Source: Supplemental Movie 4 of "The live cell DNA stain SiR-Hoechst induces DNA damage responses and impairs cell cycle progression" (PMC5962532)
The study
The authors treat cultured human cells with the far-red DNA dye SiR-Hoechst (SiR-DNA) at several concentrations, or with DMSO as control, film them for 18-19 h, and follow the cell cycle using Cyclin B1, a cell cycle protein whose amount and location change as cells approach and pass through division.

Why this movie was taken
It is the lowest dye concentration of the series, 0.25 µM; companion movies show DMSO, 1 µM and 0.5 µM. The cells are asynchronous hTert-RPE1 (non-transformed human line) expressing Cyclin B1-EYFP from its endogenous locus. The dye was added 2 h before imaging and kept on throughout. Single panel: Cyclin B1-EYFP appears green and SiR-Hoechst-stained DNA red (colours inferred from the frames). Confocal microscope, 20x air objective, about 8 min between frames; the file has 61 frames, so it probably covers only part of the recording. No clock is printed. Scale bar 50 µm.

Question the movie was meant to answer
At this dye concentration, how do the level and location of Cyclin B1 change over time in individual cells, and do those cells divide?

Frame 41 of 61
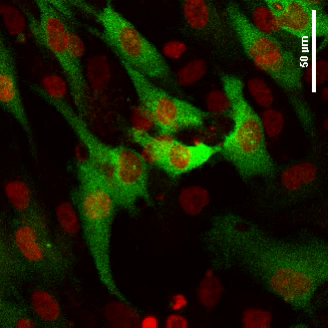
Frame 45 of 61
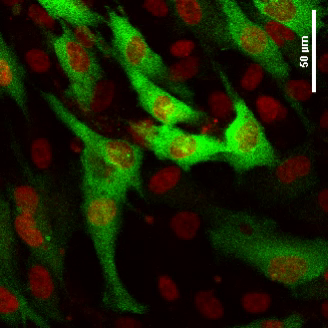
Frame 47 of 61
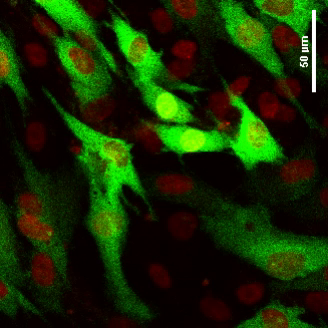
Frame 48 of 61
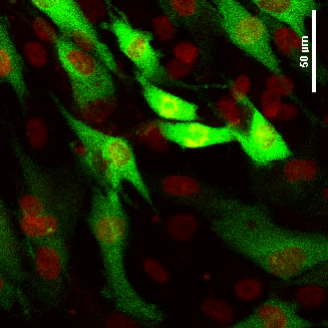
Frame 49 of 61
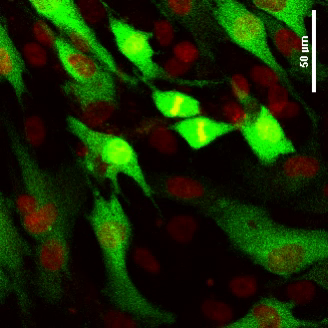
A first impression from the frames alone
Slow rise of nuclear Cyclin B1 to a plateau, with neither mitosis nor loss. Seen: Cyclin B1 over this nucleus climbs gradually to about the cytoplasmic level by frame 47 and stays there to the end (nearly 2 h). The nucleus stays smooth and the cell does not round. Dividing cells flood within one or two frames and reach anaphase about half an hour later. Established: in p53-competent RPE cells, damage in G2 can retain Cyclin B1 in the nucleus before it is degraded. Inference: this could be an early or mild form of that exit at the lowest dye dose, a stalled entry with import but too little CDK1 activity, or simply cytoplasm stacked over the nucleus in a thick, narrow cell. Two other narrow cells reached parity and then reversed it, so shape is a serious alternative.

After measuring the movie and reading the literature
Slow nuclear Cyclin B1 entry, no division seen
One cell at the lowest dye dose slowly came to show as much of a division-triggering protein over its nucleus as outside it and had not divided two hours later, which could be the start of the arrest the authors describe, but a second narrow cell did the same and then reversed, so the movie cannot settle it.

Cyclin B1 normally enters the nucleus minutes before division. In p53-competent cells with DNA damage it can instead enter slowly, stay, and be destroyed hours later without division. Is one narrow cell at the lowest dye dose doing this? The tests that would decide it (optical sections, later frames, p21 or damage staining) are not available.

What is seen: the nucleus goes from under half the cytoplasmic level to parity at about frame 47 and stays at or above it for 15 frames, about 112 min. Nuclear area and dye intensity show no condensation, and the cell does not round. It is not a protein plateau: nuclear and cytoplasmic signals keep rising until display saturation, and only their ratio levels off, peaking at 1.34. Nor is slow rise unusual, since at least three of eight dividers drift upward first.

What counts against a special meaning: I measured one more non-dividing cell in the same movie, K. It stayed at 1.05-1.31 for 22 frames, longer than the target, then fell to about 0.96 with neither division nor loss. K was narrow while at parity and wide afterwards (correlation -0.49), as expected if cytoplasm overlies the nucleus in a thick cell. One divider, F, also sat near parity for 8-9 frames, though nearly saturated. So lasting parity alone does not show arrest.

What counts for it: the target narrowed early, but between frames 43 and 54 its ratio rose from 0.73 to 1.34 with no change in width trend. An equally narrow divider had a dark nucleus for 11 frames. All eight dividers measured reached anaphase sooner after parity, seven of them in about 4-6 frames.

The 1 and 0.5 µM movies show the full course in one measured cell each: slow rise through the same range, then about 1.8-2.1 as the cytoplasm fades. None of four measured DMSO cells did this. The target never reaches those higher values.

The source paper reports this fate, illustrates it in Fig. 1a, and counts it at 0.25 µM citing this movie; the increase there is not significant by itself. Its γH2AX data do not include this dose. Nuclear trapping after damage in the same cell type is known.

I infer early import toward arrest at about 45%, cell shape at 30%, and delayed mitosis at 20%. The claim covers this one cell only. It is at most an incomplete example of the paper's headline result and adds nothing established beyond it.

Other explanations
1. Cell shape: cytoplasm over or under the nucleus in a narrow, thick cell, about 30%. For: cell K was narrow at parity (median width 34 px, frames 27-48) and fell when it spread (50 px, 54-61), Spearman -0.49, p = 0.0015, n = 39 autocorrelated frames. The target narrowed from 40-46 to 28-32 px as its ratio went from 0.4 to about 0.75. Its excess over brighter cytoplasm is at most 15%. Against: divider C, equally narrow (30-36 px), stayed at 0.46-0.71 for frames 35-45 (1 of 1); the target's later rise is not tracked by width; K's own ratio had already dropped at frames 51-52 while still narrow (32-34 px). Sections are about 2 µm thick, taken every 5 µm, but the text does not say whether the movie is a projection.
2. Delayed but normal mitosis cut off by the end of the file: about 20%. For: total Cyclin B1 still rising; divider F spent 8-9 frames near parity; the paper reports S/G2 delay at this dose. Against: 15 frames exceeds all 8 dividers.
3. Reversible partial import (also possible for K): about 4%.
4. Gain flicker, drift or bleed-through: about 1%; red does not rise with green.

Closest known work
Nearest: PMC5962532 (source, opened): same line, dye, dose and fate class. Left over: only an incomplete single-cell N:C trace.
- PMC6156224 (passages opened): RPE-1 Cyclin B1-YFP after irradiation; nuclear translocation at about 3-4 h, invariably followed by degradation, marks G2 exit. Differs in damage source and in having the outcome.
- PMC5418196 (passages opened): RPE Cyclin B1-eYFP with etoposide; p21-dependent nuclear sequestration. Differs in drug.
- PMC5647392 (passages opened): p21-bound Cyclin B1-Cdk1 complexes; biochemistry.
- PMC4615111: not available, known only through citations.

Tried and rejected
- 'Lasting parity is specific to arrest': came out against. Cell K reversed, and divider F lingered 8-9 frames.
- 'Shape excluded': my first draft was too strong. Width does not follow the target's later rise, but it does follow the ratio in K.
- Width-ratio correlation over all target frames: -0.29, p = 0.15, not decisive.
- Cell TL as a second example: nearly saturated, unusable.
- Nuclear area at frames 38-39 and 42-45: mask merged with a neighbour.
- Positive control: the measure finds floods (DMSO 0.51 to 1.81 in two frames) and non-mitotic import at 1 and 0.5 µM.
- Positions were set by hand, and cell K's mask touches neighbours in some frames, so its ratios are noisier.

